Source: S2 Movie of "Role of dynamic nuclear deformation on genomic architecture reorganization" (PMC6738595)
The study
The authors study how the arrangement of DNA inside the nucleus changes as cells differentiate. They use mouse embryonic stem cells lacking both LBR and lamin A/C, proteins that tether heterochromatin to the nuclear envelope, and turn them into neural stem cells and then post-mitotic neurons. They combine imaging with mathematical modelling.

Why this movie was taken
It is the second of three untreated examples of long-term live imaging of double-knockout neuronal cells, starting 3 days after neuronal differentiation was induced. DNA is stained with SiR-Hoechst (shown in grey); chromocenters, made mainly of highly condensed centromeric heterochromatin, are followed with this stain. Each frame is a maximum projection of 25 confocal planes 0.5 µm apart, taken every 30 min for about 44 h; the clock reads hours:minutes. Cells migrated, so the followed nucleus was re-centred; its position in the frame is not its real path. Stills from this set of movies mark some objects as cellular debris. Scale bar 10 µm.

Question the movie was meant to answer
How do the nucleus and its chromocenters behave over about two days in these cells?

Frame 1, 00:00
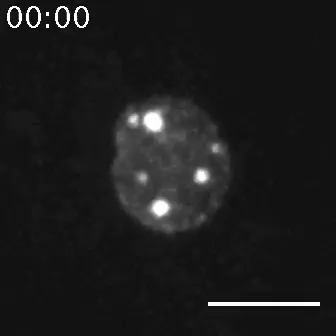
This nucleus belongs to a young mouse neuron whose heterochromatin has lost two main anchors to the nuclear envelope. Mouse centromeres are flanked by long AT-rich satellite repeats. Packed as heterochromatin, the repeats from several chromosomes cluster into chromocenters, which Hoechst-type dyes stain strongly. Normally, LBR and lamin A/C help hold heterochromatin at the envelope, while heterochromatin's self-affinity favours clustering. In other work, nuclei lacking both tethers, such as mouse rod photoreceptors, gather heterochromatin centrally into an inverted arrangement. The movie can test whether losing the tethers is enough for chromocenters to meet and fuse here, or whether nuclear movement and shape also matter.

At the start, the genome is in interphase: the nucleus is roughly 10 by 12 µm, with dim, fairly even chromatin and no condensed chromosomes. Its heterochromatin is already gathered into about six distinct chromocenters, far fewer than the 40 chromosomes of a diploid mouse cell, so much clustering has probably already happened. They are unequal: one large body has a small neighbour close by, and the others are scattered, one near the rim. Clustering is therefore incomplete. A shallow dent in one side suggests a deformable envelope. Because this is a projection, chromocenters that look internal may still touch the envelope above or below.

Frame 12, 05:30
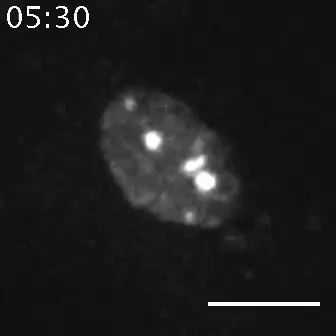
The nucleus is being strongly deformed while its chromocenters rearrange and some gather. It indents from 01:00, becomes lobed by 03:00 and deeply cleft by 03:30, then smooths into an ellipse of roughly 15 by 9 µm. These reversible changes suggest that cytoskeletal forces, probably linked to migration, are squeezing and turning a nucleus softened by lamin A/C loss.

During the strongest deformation, two smaller chromocenters lying side by side at 03:00 join into one elongated body by 03:30, whose staining is close to the sum of the two. It meets the largest chromocenter at 04:30, is clearly apart from it at 05:00, and lies against it again at 05:30 with both still distinguishable, so this contact is reversible and has not become fusion. The joined pair stays elongated for two hours, suggesting that this heterochromatin relaxes slowly, although overlap in projection could mimic some of this. Two small chromocenters remain near opposite ends, so gathering is only partial.

The timing fits deformation stirring chromatin and promoting encounters, with self-affinity holding some partners together, but one coincidence cannot establish cause.

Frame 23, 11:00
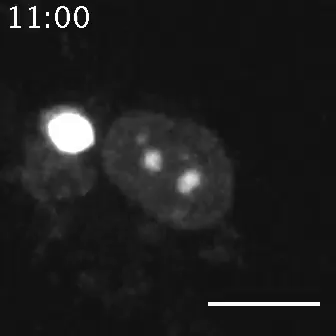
The neuron's three main chromocenters become two, but only after several encounters come apart again. The largest body and its elongated neighbour stay close at 06:30, at the opposite end of the nucleus, with the small chromocenters keeping their places relative to them. That suggests the whole nucleus turned. By 07:00 the largest lies more than 4 µm from either of the others, so its earlier contact was not fusion.

The nucleus then appears rounder and smaller in projection, through compression or tilting, and the three line up closely at 08:00. The largest and one other touch or overlap in a tapered body at 09:00, yet all three are separate again at 09:30. Only between 09:30 and 10:00 does a lasting union form: the two smaller bodies become one bar, with staining close to their sum. It is still a bar at 10:30 and shorter at 11:00, as expected if cohesive heterochromatin rounds up slowly. The largest lies alongside at 10:00 but is nearly 4 µm away at 11:00, and at least one small chromocenter also remains separate. Nuclear motion may therefore bring partners together and pull them apart, with fusion requiring lasting contact.

The intensely stained mass outside is probably condensed DNA from a dead cell, not a chromocenter.

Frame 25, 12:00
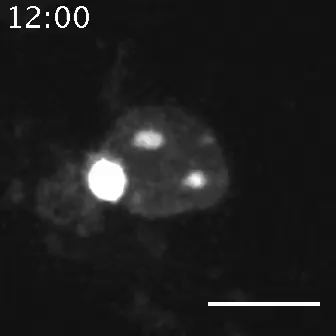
The nucleus is reshaping and probably rolling, and its two main chromocenters move apart instead of fusing. Their projected spacing grows from nearly 4 µm at 11:00 to about 6 µm at 11:30, as the nucleus lengthens and one chromocenter comes to lie near its rim. They remain more than 5 µm apart at 12:00, although the nucleus has shortened to a rounder outline. A small chromocenter first lies outside the pair, one lies between them at 11:30, and one sits near the rim at 12:00. Whole-nucleus rolling could explain much of this, but half-hour gaps make identities uncertain, so true chromatin movement cannot be excluded.

One main chromocenter looks elongated again at 11:30, and one does at 12:00. The compact shape at 11:00, which I read as rounding up, may therefore have been partly viewing angle; these bodies might also be stretched as chromatin deforms. Losing both tethers evidently does not make encounters immediate: movement can also keep chromocenters apart.

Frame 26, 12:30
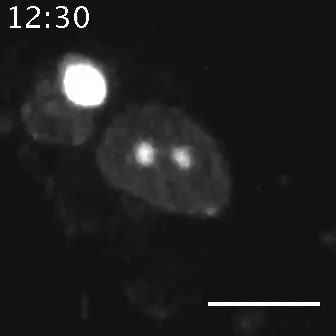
The nucleus stretches again, but this time its two main chromocenters come closer. It goes from a rounded outline about 10 to 11 µm across to a tapered ellipse roughly 13 by 9 µm, while the pair's projected spacing falls from about 5.5 to just over 3 µm. At 11:30 lengthening accompanied separation, so chromocenter spacing does not simply follow nuclear length. Rolling or tilting, with some chromatin flow, probably contributes; a projection cannot separate these or reveal a depth gap.

Both bodies now lie well inside the outline and remain distinct, so this is renewed proximity, not fusion. The elongated one looks shorter and rounder, which fits an end-on view better than rapid rounding, given its earlier persistence. A small chromocenter sits at the narrow end, against the rim in projection, so some heterochromatin may stay peripheral without either tether. The nucleus has also separated from the dead-cell mass, consistent with continued migration, although the mass could itself have moved.

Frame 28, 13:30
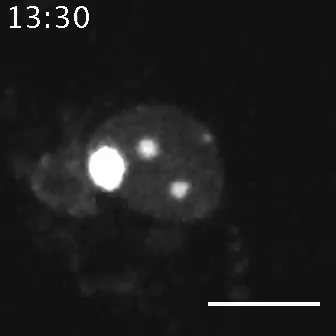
The two main chromocenters separate again, so their approach at 12:30 was another encounter without fusion. Their projected spacing widens from just over 3 to nearly 5 µm by 13:00, then hardly changes by 13:30, while the nucleus becomes broader and rounder. The line joining the pair swings by roughly 60° in the first half hour, although the nuclear long axis keeps much the same direction. In-plane turning of a rigid nucleus cannot explain that; rolling in depth, perhaps with chromatin flow inside a soft envelope, probably does.

One main chromocenter is irregular at 13:00 and compact at 13:30, so its apparent shape still depends on orientation or strain. The small rim chromocenter disappears from the narrow end, and one appears at a different part of the rim by 13:30. It may be the same body carried round, but its identity is uncertain.

The dead-cell mass now overlaps the nucleus in projection, so the separation at 12:30 was temporary and is weak evidence for migration.

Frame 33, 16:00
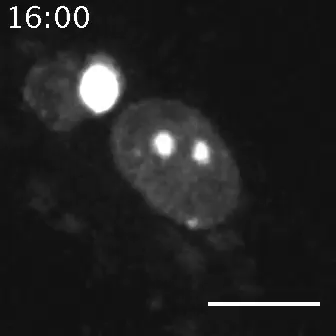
The neuron keeps deforming and probably rolling its nucleus, yet its two main chromocenters still do not fuse. Their projected spacing falls from about 4.6 to 3.6 µm by 14:00, widens to over 5 µm at 15:00 and 15:30, then drops to 3.4 µm at 16:00, while the line joining them swings sharply either side of 14:30. Meanwhile the nucleus goes from an angular outline at 15:30 to a smooth ellipse of roughly 14 by 9 µm, so its deformation is again reversible.

Both chromocenters lengthen in parallel at 15:00 and are compact by 16:00. A shared strain through soft chromatin could do this, but so could nuclear movement during the z-stack, so their sharper, brighter look at 16:00 is weak evidence for compaction.

At least two small chromocenters persist, one at the rim at the nucleus's narrow end. Over these hours, repeated stirring without lasting contact has probably left clustering stalled.

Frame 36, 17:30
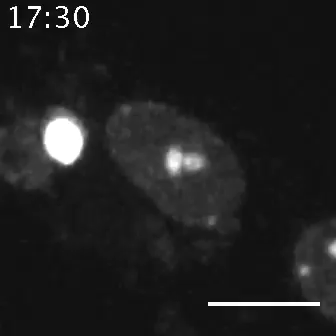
The neuron's two main chromocenters have met near the middle of the nucleus, their closest approach since the three became two. It is not a steady drift: their projected spacing widens from about 3.5 to nearly 5 µm at 16:30, falls to just over 3 µm at 17:00, and is under 2 µm at 17:30, when they appear to touch. The nucleus keeps a similar long axis and stretches to about 15 µm by the end, so chromatin flow, rolling in depth, or both could have brought them together.

Two bodies remain recognisable, lengthened roughly at right angles to each other, which a single shared strain would not produce. This is therefore contact or overlap in depth, not yet fusion. My reading that clustering had stalled now looks premature. Small chromocenters lie near opposite ends of the nucleus, so central gathering remains incomplete. Both main bodies look dimmer, but so does the surrounding chromatin, so this is no evidence of decondensation.

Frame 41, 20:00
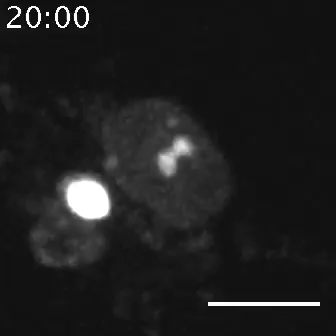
The neuron's two main chromocenters part once more, then enter their longest close association since the three became two. By 18:00 they are nearly 4 µm apart, so the meeting at 17:30 was brief contact or overlap in depth. They touch again by 18:30 and stay within about 2.5 µm through 20:00, while the line joining them swings by tens of degrees. Bodies merely overlapping in depth would probably separate in some of these views, so the pair now seems truly in contact, turning as a unit. The nuclear long axis changes much less until the nucleus broadens by 20:00, so the pair probably turns by rolling in depth, chromatin flow, or both.

Two lobes joined by a narrow waist persist, so the heterochromatin adheres without merging or rounding up. Slow coalescence would look like this, but so would reversible sticking. Two small chromocenters also remain separate, one at the rim at 20:00.

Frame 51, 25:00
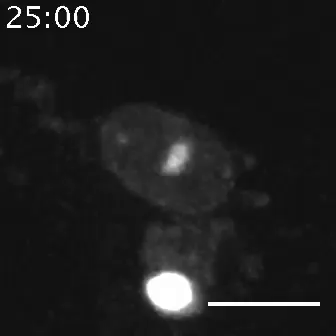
The neuron's two main chromocenters are now probably fusing into one heterochromatin body near the middle of the nucleus. Having touched since about 18:30, they never visibly separate again, so reversible sticking becomes less likely. Two lobes are still recognisable at 21:30 and 22:30, and at 22:00 the body is drawn out to nearly 5 µm without breaking. By 24:00 the waist has largely filled into a continuous bar, and at 25:00 one body about 3 to 3.5 µm long remains. Slow coalescence of cohesive chromatin fits this, but apparent length is a poor guide to it: the body looks almost round at 23:00, probably because the bar is seen nearly end-on, and is a bar again by 23:30.

The joined body repeatedly changes direction, swinging steeply between 24:00 and 25:00 while the nuclear long axis hardly turns. It survives this stirring as a unit, unlike the earlier brief encounters.

A neighbouring nucleus passes close by at 21:00 to 22:30 with several scattered chromocenters, so clustering differs between cells here, although its genotype and stage are not shown. At 25:00 small chromocenters remain toward both ends of the followed nucleus, so gathering is still incomplete.

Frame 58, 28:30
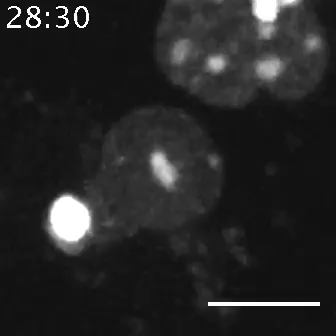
The neuron's joined chromocenter holds together as one heterochromatin body in the middle of the nucleus, which strengthens the case for fusion over reversible sticking. It has not rounded up, however: it is still a bar almost 4 µm long at 28:30, so the shortening I noted at 25:00 was probably largely viewing angle. Slow relaxation of cohesive chromatin fits this, but a remaining seam between two adhering bodies cannot be excluded.

The bar ends about 60° from where it began, but not by a steady turn: it swings by more than 50° between 26:00 and 26:30, swings most of the way back by 27:00, and then changes little. In the first half hour it turns in the opposite sense to the nuclear long axis, so rolling in depth or chromatin flow is again likely. The nucleus meanwhile broadens from an ellipse about 13 by 9 µm to a nearly round outline about 11 µm across, without splitting the bar.

Small chromocenters lie near the rim at 25:30 and 26:00, and one is still there at 28:30, so gathering remains incomplete. A larger nucleus with several scattered chromocenters passes against this one around 28:00, and no lasting dent is visible in the followed nucleus.

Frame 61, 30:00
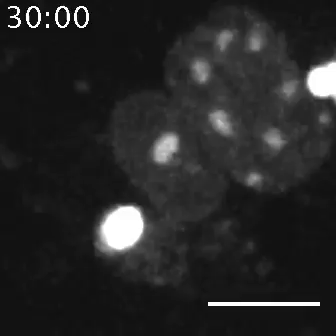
The neuron's joined chromocenter survives another bout of stirring, and its shape moves toward that of one cohesive body, which again favours fusion. The bar is little changed at 29:00, then turns steeply by 29:30 and again by 30:00. Its projected length falls from about 4 to 3 µm as it becomes broader, without visible lobes. Slow rounding of merged heterochromatin would do this, but a tilted bar can also look shorter, so the broadening is only modest support.

The nucleus goes from nearly round to elongated and slightly bent by 30:00, as the larger neighbouring nucleus returns and overlaps it in projection. Pressure from that neighbour, or the neuron's own cytoskeleton, could be deforming the soft nucleus.

The small rim chromocenter is still visible at 29:00, then no longer clear; rolling out of view is as plausible as absorption. The body in the contact zone at 30:00 probably belongs to the neighbour, whose several chromocenters remain scattered.

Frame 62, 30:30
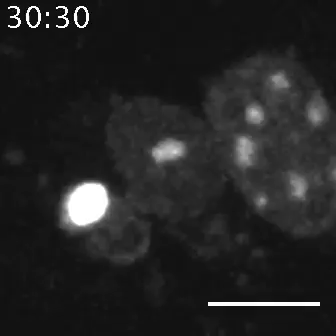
The neuron's joined chromocenter turns again as a single unit, the third large turn in a row. The bar swings by roughly 45° in half an hour while the nuclear long axis hardly changes, so rolling in depth or chromatin flow probably carries it. It keeps about the same projected size, 3 by 2 µm, so the shortening seen by 30:00 persists in a new orientation, modestly strengthening the case for slow rounding. It is still uneven, with one narrower end, so merging may be incomplete.

The larger neighbouring nucleus shifts so that it now only abuts this one, and the followed nucleus loses its bend and broadens. Released pressure would explain this, but so would the neuron's own cytoskeleton.

The neighbour carries off the contact-zone body with its other chromocenters, confirming that it was not the followed nucleus's. No small chromocenter is clear in the followed nucleus, though dim or overlapped ones could be missed.

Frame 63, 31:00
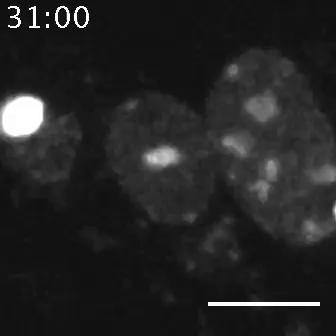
The neuron's joined chromocenter remains one central body, while small peripheral chromocenters reappear, so gathering is still incomplete. Two faint ones lie at the rim near opposite ends of the nucleus, with the bar between them. Neither was clear at 30:30, so rolling or dimness probably hid them then, and absorption is not needed to explain their absence. Without LBR or lamin A/C, some heterochromatin may still be held at the envelope by other tethers, or may simply not have met the central body.

The run of large turns pauses: the bar changes direction only slightly as the nucleus settles into a smooth ellipse about 12 by 9 µm. At roughly 3.5 by 2 µm, the bar is no rounder than before, which weakens my case for progressive rounding.

The neighbour rearranges its several chromocenters but keeps them scattered, probably partly by rolling. The dead-cell mass and its dim companion shift away from both nuclei, so they may be drifting or being dragged by cells.

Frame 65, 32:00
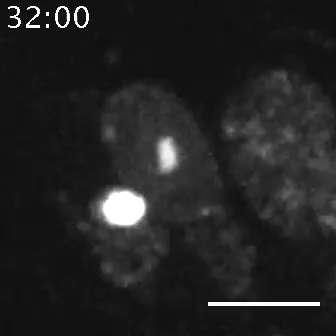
The joined chromocenter resumes large turns and still holds together, so the pause at 31:00 was brief. The bar swings about 40° by 31:30 and a further 60° or so by 32:00, in the same sense, while the nuclear long axis changes little. Rolling in depth or chromatin flow therefore remains likelier than in-plane rotation. At roughly 3.5 by 2 µm the bar is no rounder, so its heterochromatin coheres without clearly relaxing.

The nucleus stretches to about 14 by 8.5 µm and becomes slightly concave on the flank near the returning dead-cell mass; pressure from outside or the neuron's own cytoskeleton could do this. Small chromocenters appear at changing places, one on a flank at 31:30 and two near the rim at 32:00, so rolling probably carries them and gathering remains incomplete.

The neighbour draws away, and its distinct chromocenters become blurred and irregular by 31:30 and give way to patchy, granular chromatin at 32:00. Early prophase condensation is possible, but rolling or motion blur could look similar.

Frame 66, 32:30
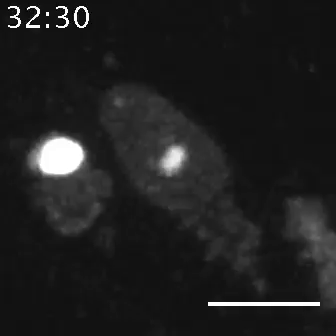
The neuron's nucleus is squeezed into a longer, narrower form, and its joined chromocenter turns again without splitting. The nucleus goes from about 14 by 8.5 to 15 by under 8 µm, and its concave flank straightens as the dead-cell mass moves away. That fits relief of local pressure, but the narrowing with no neighbour abutting suggests the neuron's own cytoskeleton, probably during migration.

The bar swings almost 40° while the nuclear long axis turns only about 10° the opposite way, leaving them nearly perpendicular. Simple stretching would tend to align the bar with the nucleus, so rolling in depth or internal chromatin flow is likelier. At about 3 by 2 µm it is slightly stubbier, within its earlier variation. One small chromocenter remains clear near the nucleus's end.

The dead-cell mass and its ring-like companion move together, probably attached. The large neighbour has mostly left in another direction, leaving possible prophase untested; re-centring alone cannot explain both shifts.

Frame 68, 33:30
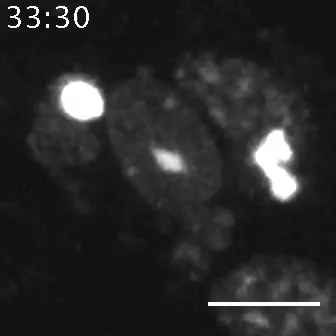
The neuron's nucleus recovers from its squeeze while its joined chromocenter keeps turning as one body, so this heterochromatin again withstands stirring. The nucleus shortens from about 15 to 13 to 14 µm and widens to 8 to 9 µm by 33:00, another reversible deformation, as expected of a soft nucleus. The bar turns only about 20° by 33:00, then roughly 75° by 33:30, ending much nearer the nuclear long axis, which changes little. Rolling in depth or chromatin flow therefore remains likely. The bar also goes from about 3 to 3.7 µm long, with tapered ends, so the stubbier form at 32:30 was viewing angle or strain, not lasting rounding.

Two small chromocenters lie on opposite flanks at 33:30, so gathering is still incomplete.

Two granular nuclei now lie nearby, one alongside the followed nucleus. Both hold many weak, irregular foci in place of the few strong chromocenters the large neighbour had at 30:30. Daughters of that neighbour would fit the prophase-like texture at 32:00, but no mitotic chromosomes were caught and either nucleus may simply have moved in. The intensely stained two-lobed mass beside them looks like the one next to the large neighbour at 29:30, so it is probably the same dead-cell DNA rather than a dividing cell.

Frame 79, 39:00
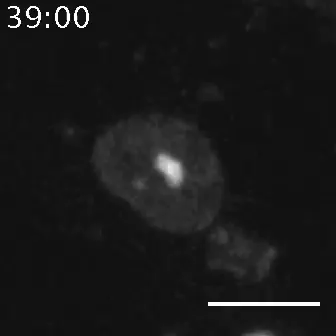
The joined chromocenter stays one body and goes on being stirred for most of this interval, settling only in the last hour. It reverses its tilt between 34:30 and 35:30, then swings to and fro by roughly 50 to 70° in single half hours between 36:00 and 38:00, before holding nearly the same direction to 39:00. The nuclear long axis changes much less, so rolling in depth or chromatin flow again seems likely. The nucleus reaches about 15 by 8 µm at 35:30, then becomes a shorter, smoother ellipse, roughly 12.5 by 9 µm at 39:00. Its outline therefore calms before its contents do; departing neighbours or gentler migration could explain the smoother shape.

The heterochromatin body is about 4 µm long at 34:30, looks compact or irregular from 35:30 to 37:30, but is again a bar about 3.5 by 2 µm from 38:00 to 39:00. Tilting or temporary strain fits better than lasting rounding; merged chromatin may relax very slowly.

Small chromocenters lie near the rim at 34:30, are unclear at 36:00 and 37:00, and one is clear at 39:00, about 3 µm from the bar in projection. Gathering is still incomplete. The ragged, dim body that stays near one end of the nucleus is probably debris attached to the cell.

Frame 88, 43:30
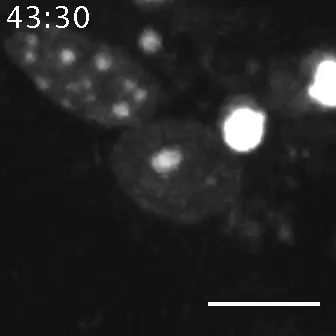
The joined chromocenter ends the recording as a single, probably fused heterochromatin body, and may finally be rounding up. It reverses its tilt between 39:30 and 40:00, when it is tapered and off-centre, then swings nearly level by 41:00. It looks almost round, about 2.5 µm across, at 42:00, and is still only about 3 by 2 µm at 43:30. Staying short at every time point from 41:00, in several orientations, favours slow relaxation more than before. A tilted bar could still mimic this, and the compact look at 35:30 to 37:30 did not last.

The nucleus alternates between rounder outlines at 40:00, 41:00 and 43:00 and a stretched one, about 14 µm long, at 42:00, so the calmer hour before 39:00 was temporary. Small chromocenters keep appearing at changing sites near the rim, and one lies over 4 µm from the main body at 43:30, so gathering remains incomplete after nearly two days.

The neighbour arriving at 43:30 has about ten scattered chromocenters, so losing the tethers, if it too is double-knockout, does not guarantee rapid clustering. The intensely stained round bodies are probably condensed dead-cell nuclei.

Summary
This young neuron gathers much of its heterochromatin into one central body through repeated encounters in a deforming nucleus. Chromocenters, clusters of satellite-repeat heterochromatin, probably cohere through self-affinity, and without LBR and lamin A/C fewer tethers should hold them at the envelope. At 00:00 the nucleus holds about six. It is deeply cleft at 03:30 and recovers by 05:30, so it deforms strongly but reversibly, probably under cytoskeletal forces. Two smaller chromocenters appear to join during that cleft. The three main bodies then touch and part several times, including a brief contact or overlap at 09:00, before two of them join between 09:30 and 10:00. The remaining two approach and part repeatedly, with brief contact at 17:30. From 18:30 they stay together, and by 24:00–25:00 they form a continuous bar, probably by fusion. The bar survives many large turns and further deformation, remaining single until 43:30, when it is somewhat stubbier. Small chromocenters persist, some near the rim, so gathering is incomplete. Nuclear movement probably both creates and breaks encounters, while lasting contact allows fusion.

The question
The movie answers the descriptive question fairly clearly for one nucleus. The nucleus deforms reversibly and probably rolls (03:00–05:30, 32:00–33:30, 42:00–43:00), while its chromocenters become fewer and larger: about six at 00:00, two main bodies at 13:30, one bar at 25:00 and one body at 43:30. Gathering is intermittent, with failed encounters between 04:30 and 18:00, and incomplete. Whether deformation drives clustering is answered only in part: the early joining coincides with strong deformation, but deformation also accompanies separation. There is no control with tethers intact or deformation blocked, and half-hourly projections hide depth and paths.

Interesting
1. The joined body stays elongated for many hours after 25:00. It looks compact at 35:30–37:30 but is a bar again by 38:00, and only from 41:00 does it stay short, about 3 by 2 µm at 43:30. Fused heterochromatin may be very viscous or gel-like, or a seam may remain. I am moderately sure of the persistence, but not of the cause or of the final rounding. Photobleaching half of the body and faster 3D imaging would test for mixing.

2. The bar turns by tens of degrees while the nuclear long axis changes little (30:30, 32:00–33:30, 36:00–38:00). The nucleus may roll about that axis, or chromatin may flow inside it. I am sure of the mismatch, but not of the mechanism. Tracking envelope landmarks and chromocenters in 3D, with and without dynein or actomyosin inhibitors, would separate these.

3. A neighbour at 43:30 has about ten scattered chromocenters. It may be at another stage, a different cell type, or less stirred. I am sure of the difference; its identity is unknown. Genotyping and neuronal-marker staining after imaging, with lineage timing and deformation measurements, would help.

